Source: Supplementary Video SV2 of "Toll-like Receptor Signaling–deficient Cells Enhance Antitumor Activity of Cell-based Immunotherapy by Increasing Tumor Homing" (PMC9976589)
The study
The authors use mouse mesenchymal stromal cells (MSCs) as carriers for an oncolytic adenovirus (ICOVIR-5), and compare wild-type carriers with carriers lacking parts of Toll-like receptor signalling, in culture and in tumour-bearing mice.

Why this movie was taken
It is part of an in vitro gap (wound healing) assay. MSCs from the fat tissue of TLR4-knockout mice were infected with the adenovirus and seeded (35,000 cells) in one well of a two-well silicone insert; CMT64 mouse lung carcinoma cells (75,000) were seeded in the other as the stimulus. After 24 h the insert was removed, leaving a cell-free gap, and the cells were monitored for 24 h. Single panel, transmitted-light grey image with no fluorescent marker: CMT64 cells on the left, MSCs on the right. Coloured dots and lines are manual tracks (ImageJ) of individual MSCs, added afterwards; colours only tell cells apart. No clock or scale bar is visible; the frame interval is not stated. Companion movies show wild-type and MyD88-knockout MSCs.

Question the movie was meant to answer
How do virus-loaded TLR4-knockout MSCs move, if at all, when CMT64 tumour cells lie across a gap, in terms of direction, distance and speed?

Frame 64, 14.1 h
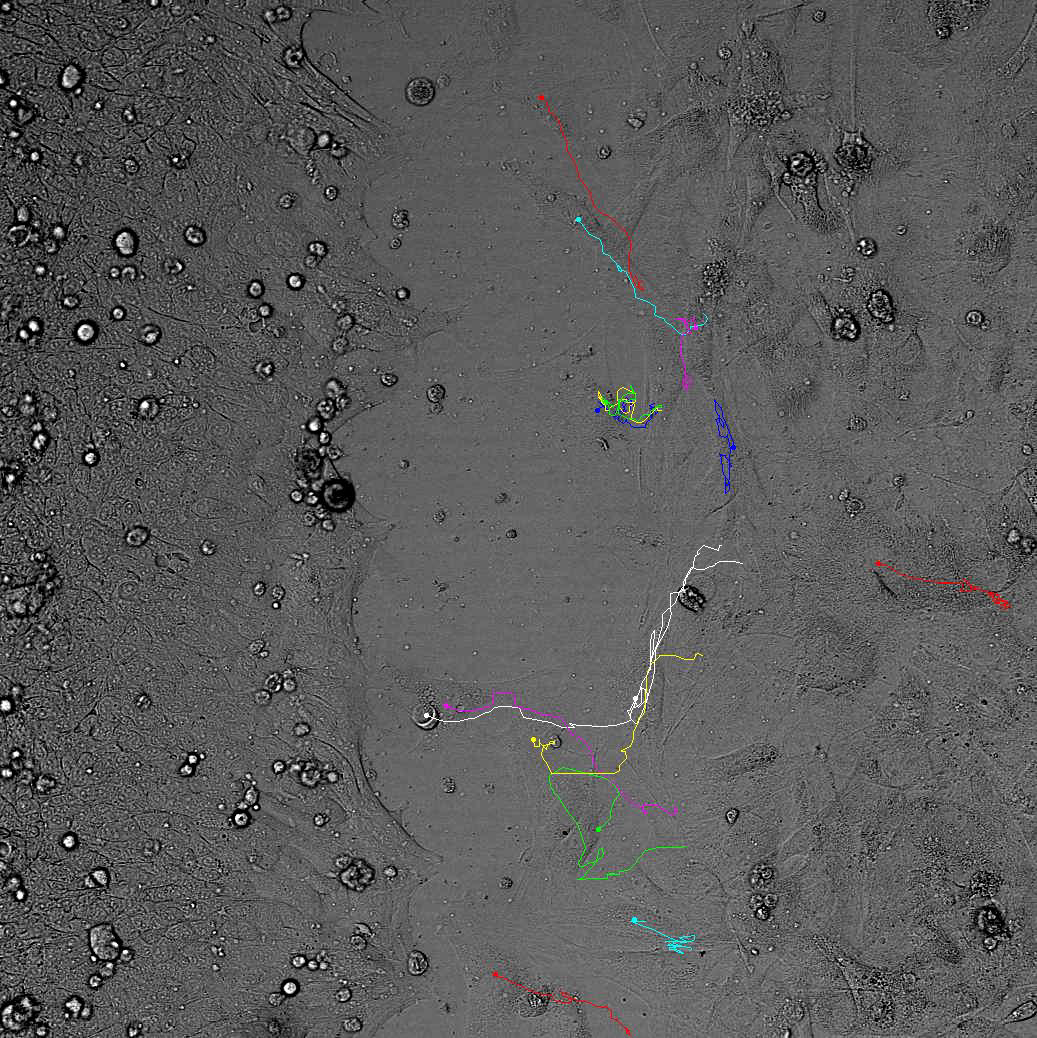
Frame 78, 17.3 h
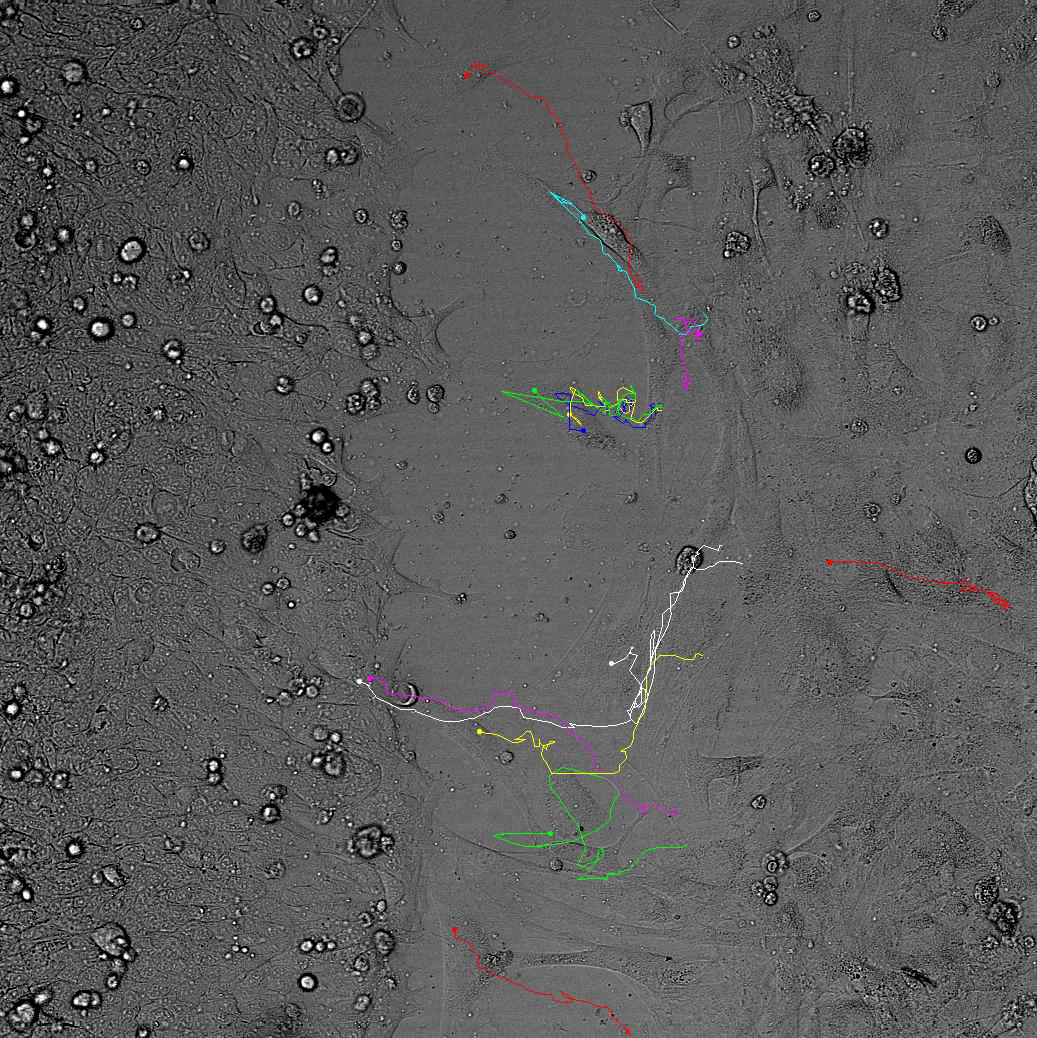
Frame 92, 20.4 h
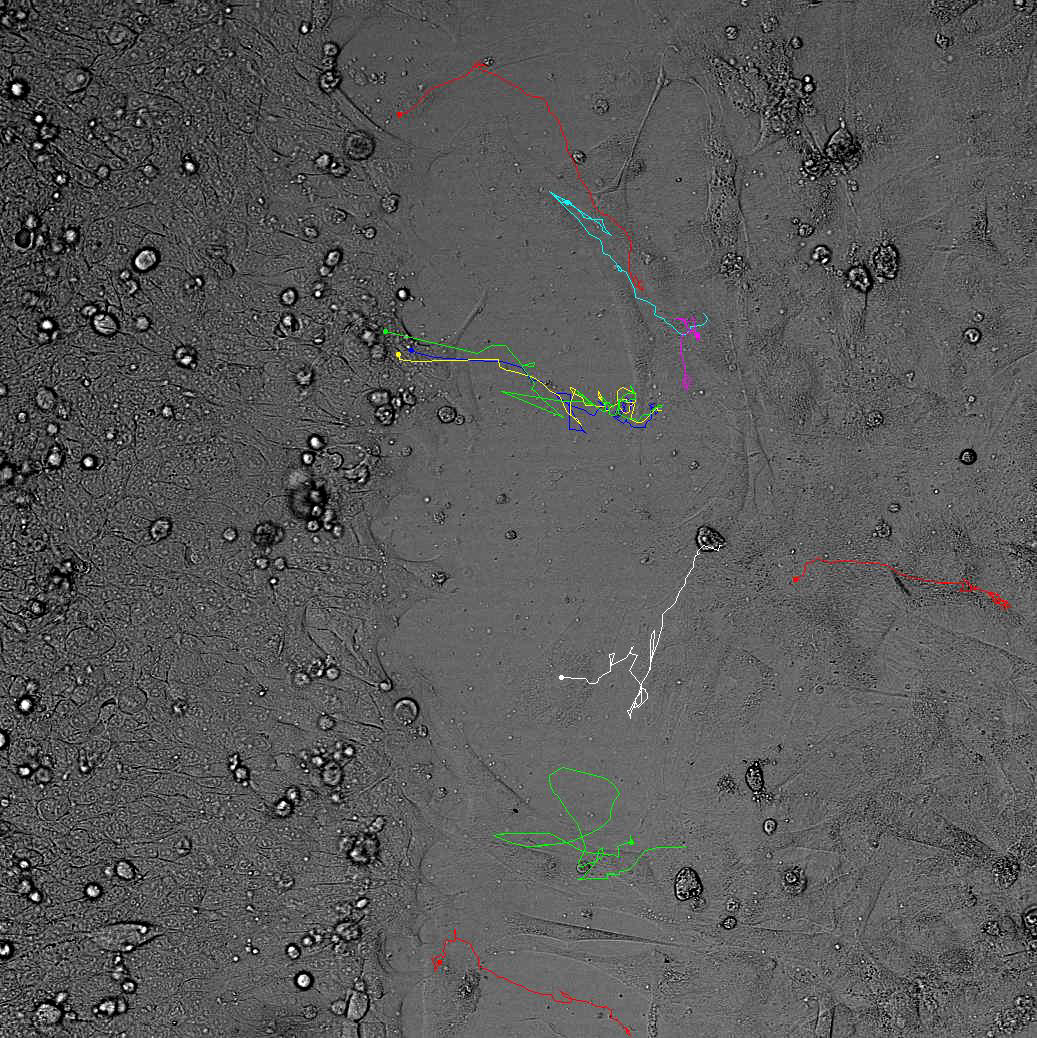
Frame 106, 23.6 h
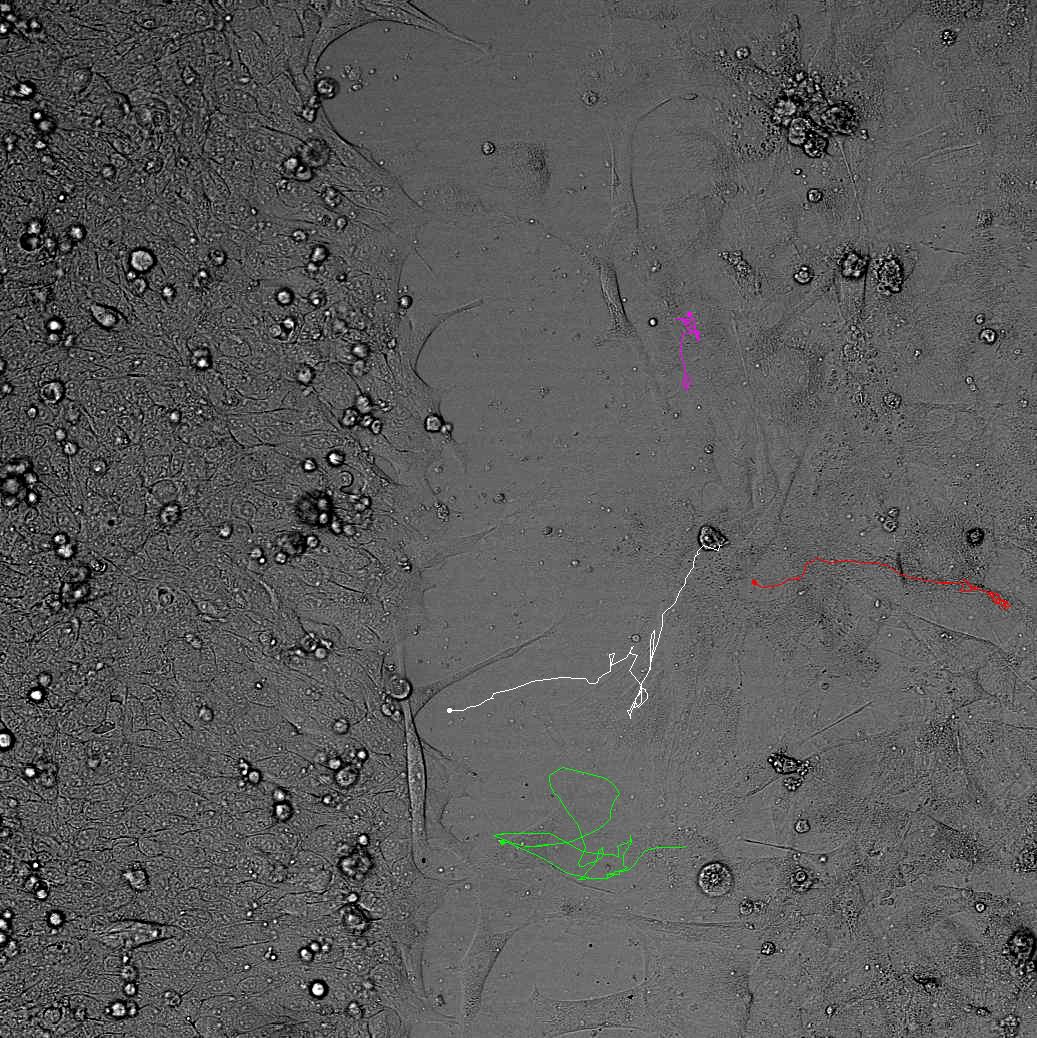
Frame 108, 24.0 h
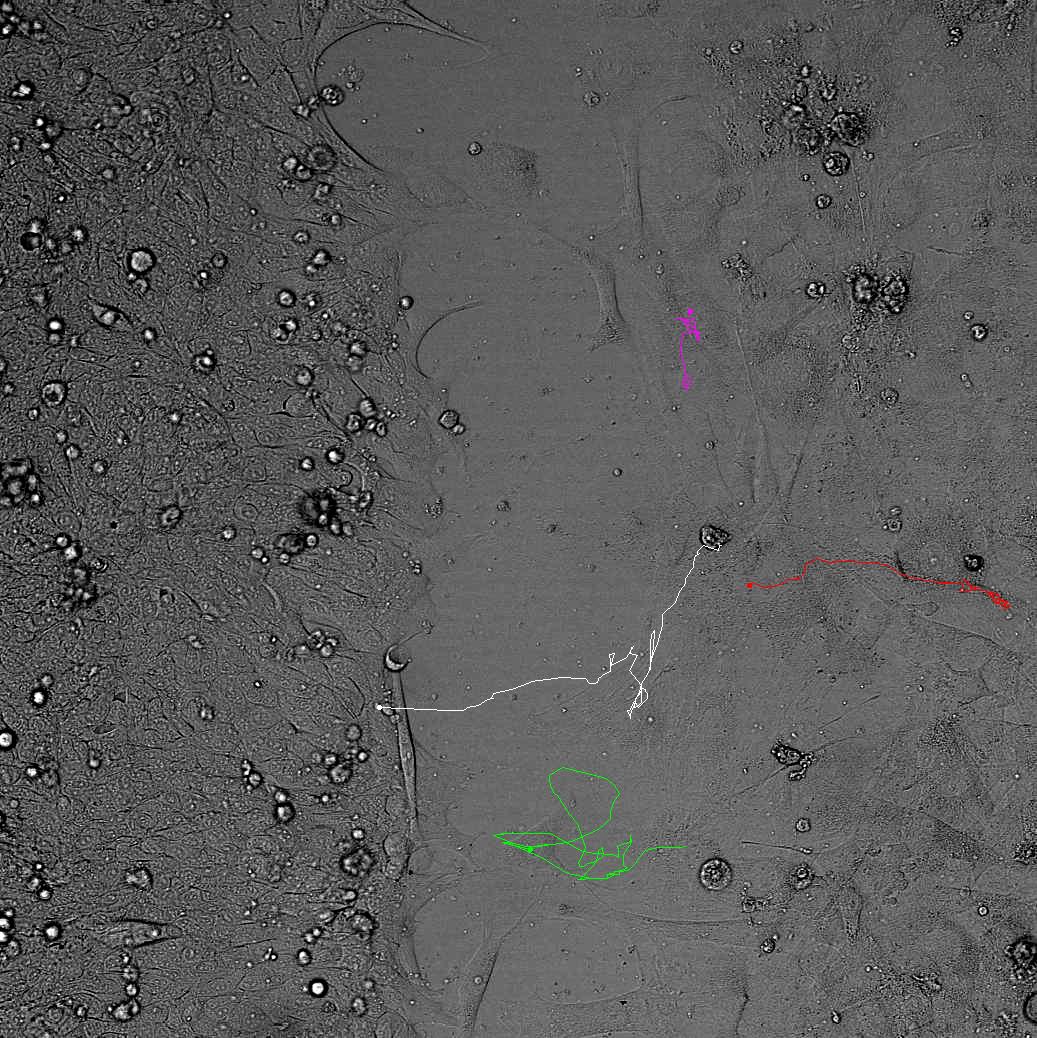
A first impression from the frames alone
Hesitant MSCs switch to a fast, straight run only when the remaining distance to the tumour border is short. Seen: the leading pair speeds up after about 12.6 h, the follower around 17.3-18.4 h, the mid-margin group around 19.1-20.0 h and the late cell after 23.8 h. Each does so after hours of sliding, circling or zigzagging, with the CMT64 front roughly a quarter to a third of the original gap away, or closer for the late cell. The starts are spread over more than 11 h, so distance may predict the switch better than elapsed time. Inference: a short-range cue (steep local gradient, filopodial touch, tumour-deposited matrix) could act instead of a gap-wide gradient. Alternatively, polarity may simply stabilise once a cell frees itself from sheet neighbours. The looping cell is a counterexample.

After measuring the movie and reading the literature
Late speed-up of stromal cells nearing tumour cells
Most stromal cells that cross the gap approach the tumour cells faster late in the movie, but they do not become straighter, the change comes at widely different distances, and distance cannot be told apart from elapsed time or from leaving the parent sheet.

The test this idea most needs, the same gap with no tumour cells opposite, does not exist in the movies or in the paper passages and figures I read. What can be tested is whether late runs are real, straight, and set by distance.

Late runs are partly real. A two-segment fit finds a faster late approach in 6 of 7 cells that neared the front here and 13 of 16 over three movies, against 2 of 6 and 8 of 18 cells that stayed away (p 0.10 and 0.04). That is weak evidence: shuffled tracks give such a break 25-57% of the time, and accelerating cells are the ones that arrive. Speed within 130 px is higher than shuffling predicts here (5 evaluable cells, p<=0.01 in every leave-one-out), but approach is not firmly so (p 0.09). MyD88-knockout cells agree in 3 of 5, wild type in 1 of 3.

Several details fail. Paths are clearly straighter near the front in only 1 of 6 cells here. The 'mid-margin group' and the 'leading pair' each appear to be one cell marked more than once, and paired marks agree poorly step by step (r 0.32). The late cell's event at 23.8 h is a single dot jump, and much of the mid cell's run is one step at the border. The bottom red cell, which I first miscounted, reaches the front with no near-front rise in approach. The looping cell comes within 65 px and turns back.

The distance interpretation is not supported. Break points lie 48-252 px from the front here and up to 453 px elsewhere. With time held, distance predicts almost nothing within crossing cells (0.02, 0.10, 0.10); with distance held, time predicts a little (0.20, 0.44, 0.16). Yet the spread of break distances is not significantly wider than that of break times (bootstrap spans zero), and time and distance correlate -0.81 to -0.96, so neither wins. Across all cells, nearer ones approach faster at a given time (-0.28, -0.12, -0.34), as a cue or plain selection would both give. Displacement from the start predicts speed in two movies but not this one.

My best account, inferred, is gradual speeding-up after leaving a crowded margin, with contact and manual marking sharpening the end. A short-range tumour cue stays at about 12%. The paper gives only whole-track averages; the nearest opened paper, PMC4058079, concerns contact responses of tumour cells, not a distance switch in stromal cells.

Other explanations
1. Short-range tumour cue (steep gradient, filopodia, deposited matrix), about 12%. For: near-front speed in TLR4 and MyD88. Against: break points 48-252 px; no gain in straightness; WT approach reversed; bottom red shows no near-front rise in approach; the looping cell turns back at about 65 px. Needed test (empty facing well, fixed cells or conditioned medium) not available.
2. Contact pull or re-marking at the border as the whole story, about 13%. For: 94, 71 and 46 px single-interval steps, 2 of 7 cells. Against: the speed difference survives dropping steps over 60 px; the follower's run lasts many frames.
3. Global time effect (recovery from insert removal, viral cycle), about 10%. For: time is slightly the better predictor in crossers. Against: 10 of 18 non-crossers show no accelerating break; time and distance correlate -0.92/-0.81/-0.96 in crossers, so they cannot be separated.
Remaining about 5%: chance and tracking error.

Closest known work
PMC9976589 (source, passages and figures opened): same cells and movie; whole-track averages only.
PMC4058079 (nearest opened, passages): ibidi-insert dispersal and collisions of PC-3 prostate cancer cells; cites attractive migration of metastatic cells on contact with stromal cells. Similar: contact-dependent response and single-cell tracking. Differs: the tumour cell is the tracked cell, and no speed-v-distance analysis was seen.
PMC7996888 (opened, passages): texture-based tracking of glioblastoma wound edges; states that cell contacts modify migration relative to a free cell. It tracks edges that cells do not leave, so it supports the principle but does not show release.
PMC6589087, PMC5590985 (abstracts only): heterotypic contact inhibition; MSC migration up an SDF-1alpha gradient.
Left as new: only the description that, in this assay, MSCs reaching the tumour front tend to accelerate late without straightening. Eight searches found no distance-triggered run of MSCs; that is not proof of absence.

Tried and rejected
First linker stuck to line crossings and swapped the two white tracks; fixed in a check. Bottom red was cut at frame 60 and miscounted as non-crossing; restored in a check, where it weakens the near-front claim. MyD88 cyan1 was dropped for bad linking although it reached the front. MID and WT green1 had too few usable near steps for the final shuffle test. Two scripts failed (5; 24 part-way). Drift rejected as cause. 'Distance is the better predictor' was not shown; 'time is the better predictor' was not shown either (bootstrap spans zero). Limits: front error of tens of px near floating cells, overlapping windows, 130 px cut-off taken from the reader's 'quarter to a third of the gap'.

